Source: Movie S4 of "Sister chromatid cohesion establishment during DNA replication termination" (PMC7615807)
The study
The authors watch single DNA molecules being replicated in Xenopus laevis egg extracts, to find out what happens to cohesin, the ring-shaped complex that holds sister DNAs together, when it was loaded on the DNA before replication and replication machines reach it.

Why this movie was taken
It belongs to the experiments in which replication starts from multiple origins on the same DNA, so that replisomes can converge. There are no cells: the narrow strip is a view of surface-immobilized DNA, which is not itself said to be stained. Two proteins are fluorescent: GINS labelled with LD555, a part of the CMG helicase that marks replisomes, and pre-loaded recombinant Xenopus cohesin labelled with JF646. The frames show magenta and green, with overlap appearing whitish. The caption does not say which colour is which; cohesin is magenta in the paper's Movie S1, but this assignment is unsure here. 31 frames; frame interval and scale are not given, and no clock is visible in the frames seen.

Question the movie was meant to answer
How do the replisome and cohesin signals behave over time on a DNA molecule replicated from several origins?

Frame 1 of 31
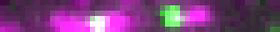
Cohesin encircles DNA and, once replication has finished, holds the two sister copies together. Here it was loaded beforehand, so it lies in the path of the replication machinery that the egg extract assembles. Each replisome is driven by CMG, a helicase built from CDC45, the MCM2-7 ring and GINS, which travels along the leading strand and unwinds the duplex; labelled GINS therefore reports where forks are. An origin normally fires two CMGs that move apart, and forks from neighbouring origins eventually converge, after which CMG is unloaded. A cohesin ring met by a fork could be passed, pushed ahead, displaced, or transferred behind it onto the sisters, and with several origins it could also be trapped between two converging forks.

If the channels are assigned as in Movie S1, replisomes are already present at two separate sites on this DNA. One GINS focus lies within a broad cohesin-rich stretch, with cohesin on both sides, and the other abuts a compact cohesin focus, overlapping it only at the edge. Replication has thus probably begun, with cohesin still bound. Overlap at this resolution shows proximity, not contact, and one frame cannot give fork direction or tell one CMG from an unresolved pair.

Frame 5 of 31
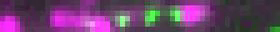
Both origins are now behaving bidirectionally: each of the two GINS foci has resolved into a pair, so each was probably two sister CMGs too close to separate at first. By the latest frame there are four GINS signals, though the outermost one within the cohesin-rich stretch is weak. Separation is uneven. The two inner replisomes advance toward each other, narrowing the unreplicated DNA presumed to lie between them, while the outer two move little. One of these stays beside the compact cohesin focus, which also holds its place; cohesin might hinder that fork, but ordinary differences in fork speed are possible.

The inner replisome from the cohesin-rich site first had cohesin just ahead and has now caught up with it. Much of that cohesin signal drops as they meet, by unloading, bleaching or sliding away, but a weaker part still coincides with GINS, whereas the opposing inner replisome carries none detectable. The fork does not slow on contact, so this cohesin is no firm barrier; the remainder may be pushed or may be about to pass. Bright cohesin also lies behind this fork, but it was there before the encounter and does not show passage.

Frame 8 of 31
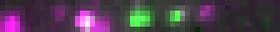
The two inner forks have now met, or nearly so: their GINS signals closed in over successive frames and fused into one bright, elongated focus between the origins. The signal persists, so both CMGs are probably still bound; in frog extracts CMG is marked for unloading only after replisomes converge [PMC8682755]. Fusion could also mean they are merely too close to resolve. Cohesin arrives with one of them: the inner fork from the cohesin-rich side still overlaps cohesin as it advances, then cohesin lies between the two closing GINS signals, and a faint part remains over the fused focus. That fits cohesin being pushed into the shrinking gap, though GINS brightness makes the faint remainder hard to measure.

Cohesin ahead of the outer forks also changes. The compact focus beside one fork dimmed abruptly, leaving weak signal at the fork and a remnant farther out, by unloading, sliding or bleaching. That fork still has not advanced, which weakens my suggestion that cohesin was holding it back. At the opposite outer fork, cohesin shifted inward and now overlaps GINS. Because the fork itself barely moved, cohesin probably slid to it, or the DNA fluctuated, rather than being swept up.

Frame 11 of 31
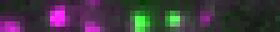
The replisome at the outer fork on the cohesin-rich side loses its GINS signal: still strong one frame after the last note, it then dims and is gone by the latest frame. CMG may have been unloaded or lost, but bleaching of one or a few dyes would look the same, and no partner fork is seen converging there.

Cohesin beside it also redistributes. A bright focus replaces a faint one farther out within a single frame and then holds its place, while the cohesin that overlapped GINS fades, leaving a remnant at the strip's edge. The new focus appeared while GINS was still in place, so the fork did not visibly push it there; cohesin probably slid along the DNA, although recruitment from solution is possible.

The two inner forks now form a more compact GINS focus, strengthening the case for convergence. Its persistence suggests that unloading is not complete. The opposite outer fork remains nearly stationary, with weak cohesin still ahead.

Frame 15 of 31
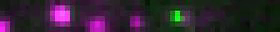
The two converged CMGs have probably been unloaded, which would mark completed replication between the origins. Their shared GINS focus, bright at the last note, is gone from its site one frame later and does not return. Losing such a bright signal at once fits unloading better than separate bleaching of two dyes, though bleaching remains possible. A weak GINS signal beside cohesin in the cohesin-rich stretch lasts only that one frame, so its origin is unclear.

Cohesin is retained near this termination site: it is faint but distinct in the very frame in which GINS disappears and becomes compact by the latest frame. Because cohesin came in with one of the inner forks and lay between the two as they closed, it was probably brought there by convergence and left on the replicated DNA when CMG came off. Cohesin sliding in from the side is still possible, and position alone does not prove that it encircles both sisters.

The remaining outer fork keeps its GINS and barely moves. Weak cohesin that lay farther ahead is replaced by cohesin just in front of this fork, which varies in brightness but is still detectable, so it more likely diffused to the fork than was swept up. The bright outer cohesin focus dims sharply and recovers, so brightness changes alone are weak evidence for loading or loss; a faint GINS-like signal overlaps it in the last two frames.

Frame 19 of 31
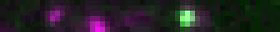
The remaining outer replisome, nearly stationary until now, begins to advance slowly: its GINS focus shifts stepwise away from the replicated region. The cohesin foci do not shift together in that direction, so whole-molecule drift is unlikely. CMG is probably still unwinding DNA here, having met no opposing fork.

Weak cohesin first lies just ahead of this fork, then increasingly overlaps GINS, and by the latest frame the two nearly coincide, with faint cohesin still in front. The fork may be pushing cohesin, or cohesin may have diffused to it and be about to pass or transfer; none has clearly emerged behind it. Its advance suggests that this cohesin is not a firm barrier.

On the replicated side, the cohesin between the former origins persists, then becomes faint and diffuse, as expected if it is sliding, though loss is possible. The bright outer focus dims abruptly only at the end, and the one at the strip's edge fades away progressively. Unloading, bleaching and movement out of view remain alternatives.

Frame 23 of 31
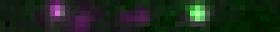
The remaining outer replisome keeps advancing in small, uneven steps, and the cohesin it met goes with it. Cohesin at its leading edge comes to overlap GINS completely, dims sharply in the next frame, then brightens again over GINS by the latest frame, after the fork has moved on. It is never left as a separate focus behind the fork. This fits cohesin being pushed or held at the fork; in a reconstituted yeast system CMG most often pushed cohesin or confined it [PMC7619401]. The dimming may be dye blinking or brief sliding out of the spot. Overlap at this resolution cannot tell cohesin just ahead from cohesin carried on a newly made strand, so transfer is neither shown nor excluded.

Behind the fork, weak cohesin persists near the former convergence site. The next focus shifts steadily away from the fork toward the outer cohesin and becomes dim and diffuse, which fits sliding with possible loss. The outermost cohesin recovers at once, so the dimming I noted last time was only fluctuation. A weak GINS-like signal overlaps it in the last three frames; it stands above background, but bound CMG, GINS stuck there and a labelled particle are all possible.

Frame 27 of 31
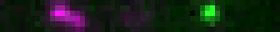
The last outer replisome keeps unwinding DNA: GINS advances outward while staying bright and compact. The cohesin that has been travelling with it becomes weak, still overlapping GINS in the first two frames and barely detectable in the last two. No cohesin focus is left behind the fork, so passage followed by a stop on the sisters is not seen. Dye blinking, bleaching, loss, or rapid sliding off the fork could each explain the fading, and these frames alone do not rule pushing in or out.

Far behind the fork, cohesin gathers beside the outermost focus. The neighbouring focus brightens again, moves abruptly toward it, then stays close with small back-and-forth shifts, so the loss I considered for it last time is unlikely. It probably slides along DNA and meets a limit there, perhaps other cohesin or the end of the mobile stretch, although DNA fluctuation could contribute. The weak GINS-like signal at the outermost cohesin lingers for two frames and is then gone. Near the former convergence site, cohesin flickers and fades to a diffuse trace, through loss, bleaching or sliding.

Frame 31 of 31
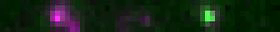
The last outer replisome stays on the DNA but no longer advances: its GINS focus holds position through all four frames. It has stopped about where the diffuse cohesin signal along this molecule ended at the start, so it has probably reached the end of the DNA or its attachment to the surface; a pause short of the end is possible because the DNA is unstained. Cohesin again overlaps GINS in every one of these frames, after nearly vanishing, and no cohesin was waiting at this place before the fork arrived. That fits cohesin that stayed at the fork and blinked back, so the earlier fading was probably not a final loss; arrival of another cohesin is the alternative.

Cohesin on the replicated side remains mobile. Near the former convergence site a dim patch brightens once, then reappears closer to the fork, consistent with sliding. The two outermost foci stay close together, supporting a limit to movement there.

GINS signal returns at the outermost cohesin: it strengthens over three frames, becomes very bright, then drops to a trace in one frame while cohesin remains. Its recurrence at the same place favours a site where GINS or CMG binds or sticks, but because both signals rise together at the peak, a fluorescent aggregate is also possible. No moving fork emerges from it, so a new origin is not shown.

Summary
In egg extract, origins fire pairs of CMG helicases that unwind DNA in opposite directions. When neighbouring forks meet, CMG is normally unloaded. Pre-loaded cohesin lies in their path. Two origins are active at frame 1, and each GINS focus splits into a pair by frame 5. One inner fork catches up with cohesin by about frame 5, keeps part of it, and cohesin lies between the two inner forks at frame 7, just before their GINS signals merge (frame 8). The merged GINS tightens and is lost at once at frame 12, probably by unloading, while cohesin remains at this site and later spreads into a faint trace. The outer replisome on the cohesin-rich side loses its GINS by frame 11, through unloading, loss or bleaching. The other outer replisome hardly moves until about frame 15, then advances through frame 27 with cohesin at or just ahead of it in most frames, and stops in frames 28–31, probably at the end of the DNA. Two cohesin foci stay near the opposite end.

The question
Largely yes. Pairs of GINS separate (frames 1–5), inner forks converge (5–8), and their signal disappears together (12) while cohesin stays at the termination site. That cohesin probably arrived with one of the converging forks (frames 4–7), so it is not simply a late arrival. The remaining outer fork meets cohesin at about frame 13; cohesin signal then moves outward with it, nearly vanishing at frames 26–27 and returning at 28–31, and never forms a focus behind it. This fits pushing, with dye blinking or brief excursions, and resembles the fork said to push cohesin in Movie S2. Overlap cannot separate pushing from transfer onto one new strand, and retention at the termination site does not prove that cohesin encircles both sisters. This is one molecule with unstained DNA and possible bleaching. The channel assignment is supported by Movie S2, where the signal read as GINS diverges like sister forks.

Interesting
First, cohesin is at the meeting point before, and again as, GINS disappears (frames 7–12). Convergence may gather cohesin and CMG unloading may leave it on the sisters. The order is fairly clear, though signal over the bright merged GINS is faint at frames 10–11. Blocking CMG unloading, for example with a p97 inhibitor, would show whether cohesin then stays trapped with the CMGs or is pushed past.

Second, cohesin does not obviously set fork speed. The inner fork carrying cohesin advances at least as fast as the opposing fork without it (about 5 against 4 units of display distance per frame, frames 3–6), whereas the outer fork is nearly still until about frame 15 and then moves at about half that pace. It stayed put even after neighbouring cohesin dimmed (frame 6), so intrinsic pausing or DNA slack could explain it. Comparing fork speeds with and without cohesin on stained DNA would test this.

Third, GINS signal recurs at the outermost cohesin (weakly at frames 14–15 and 21–25, brightly at 30) and drops away while cohesin remains. It may be GINS sticking there, a blinking bound CMG or an aggregate; confidence in any is low. Labelling a second CMG subunit and blocking origin firing could separate these.

